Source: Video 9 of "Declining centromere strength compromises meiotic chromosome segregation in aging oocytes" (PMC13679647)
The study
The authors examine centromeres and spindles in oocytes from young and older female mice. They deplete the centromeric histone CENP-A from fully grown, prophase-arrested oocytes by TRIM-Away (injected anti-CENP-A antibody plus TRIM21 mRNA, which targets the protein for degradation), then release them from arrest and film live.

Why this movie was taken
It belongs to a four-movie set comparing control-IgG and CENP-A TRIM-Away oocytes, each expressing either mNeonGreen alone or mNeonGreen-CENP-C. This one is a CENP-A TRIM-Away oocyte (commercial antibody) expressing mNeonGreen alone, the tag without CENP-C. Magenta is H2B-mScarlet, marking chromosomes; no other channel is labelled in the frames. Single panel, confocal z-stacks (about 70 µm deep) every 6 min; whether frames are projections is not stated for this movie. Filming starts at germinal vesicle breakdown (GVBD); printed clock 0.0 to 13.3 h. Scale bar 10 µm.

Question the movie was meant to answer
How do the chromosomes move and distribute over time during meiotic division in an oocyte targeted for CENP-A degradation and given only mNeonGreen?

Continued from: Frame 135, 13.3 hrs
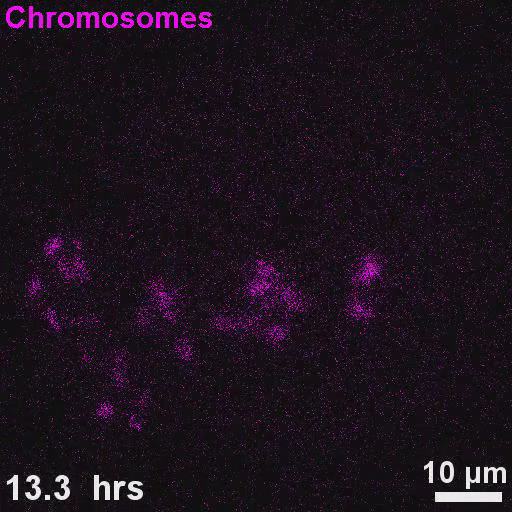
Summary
Mouse oocytes sort 20 bivalents on a spindle built without centrioles; kinetochores, founded on CENP-A and CENP-C, normally hold them at its equator until homologues part. Here H2B-mScarlet shows chromatin in a nucleus-sized territory at 0.0 h, scattered bodies by 1.6 h, and then repeated gathering and dispersal. The bodies split in two at 3.3 h, remix by 4.0 h, compact at 4.9 h and form only a ragged band at 5.4-5.6 h. Probably moving microtubules carry them on weak, short-lived attachments.

At 6.4-6.7 h, on a near-normal schedule, the oocyte enters anaphase I from this disorder. A smaller set, about a third to 40% of the signal, ends outside the oocyte's outline, faintly marked by reporter in the cytoplasm, in what is almost certainly the first polar body. The larger set stays inside, packs tightly by 7.2 h and reopens by 8.3 h as meiosis II begins. It then wanders through the egg, stretches to about 36 µm by 11.9 h, and is still scattered at 13.3 h. The polar body set keeps shifting too.

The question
The chromosomes keep moving, never hold a compact plate in either division, and are shared unevenly between egg and polar body. Meiosis I scatter is clear at 3.3-6.4 h; meiosis II scatter lasts from 8.3 h to the end. The cell cycle nevertheless advances: anaphase and polar body formation occur, with no visible exchange afterward. In the companion control, bivalents gather from about 3 h, divide at 6.3 h and form a second plate by about 9.3-9.8 h. In the companion oocyte given CENP-C after CENP-A TRIM-Away, the bodies first scatter widely but are mostly gathered by 3.8 h and in a plate by 4.8 h. These are single oocytes, so they suggest rather than prove that CENP-A loss causes the scatter and CENP-C relieves it. Whether every homologue pair separated cannot be established, and the spindle and membrane are unlabelled.

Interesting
1. Anaphase begins within minutes of the control's time despite unaligned chromosomes. The checkpoint may be weakly activated, as when Spc24 loss removes Mad2 and hastens division [PMC5342138]. Confidence is high for the division, moderate for the cause. Securin or cyclin B reporters, Mad2 imaging and chromosome spreads would test it.

2. The egg's set travels about 34 µm through the cytoplasm by 9.9 h. A meiosis II spindle poorly anchored at the cortex could explain it. The movement is clear, the explanation uncertain. Tubulin and actin markers would test it.

3. Chromosomes repeatedly outline hollow territories, in the egg and in the polar body. In tubulin-labelled CENP-A TRIM-Away oocytes they sit on the surface of the microtubule mass, so arm-based forces or residual kinetochores may still move them. Confidence is moderate for the pattern, low for the mechanism. Three-dimensional tracking with tubulin, chromokinesin inhibition, cold-stable microtubule assays and CENP-A/CENP-C staining would separate these.

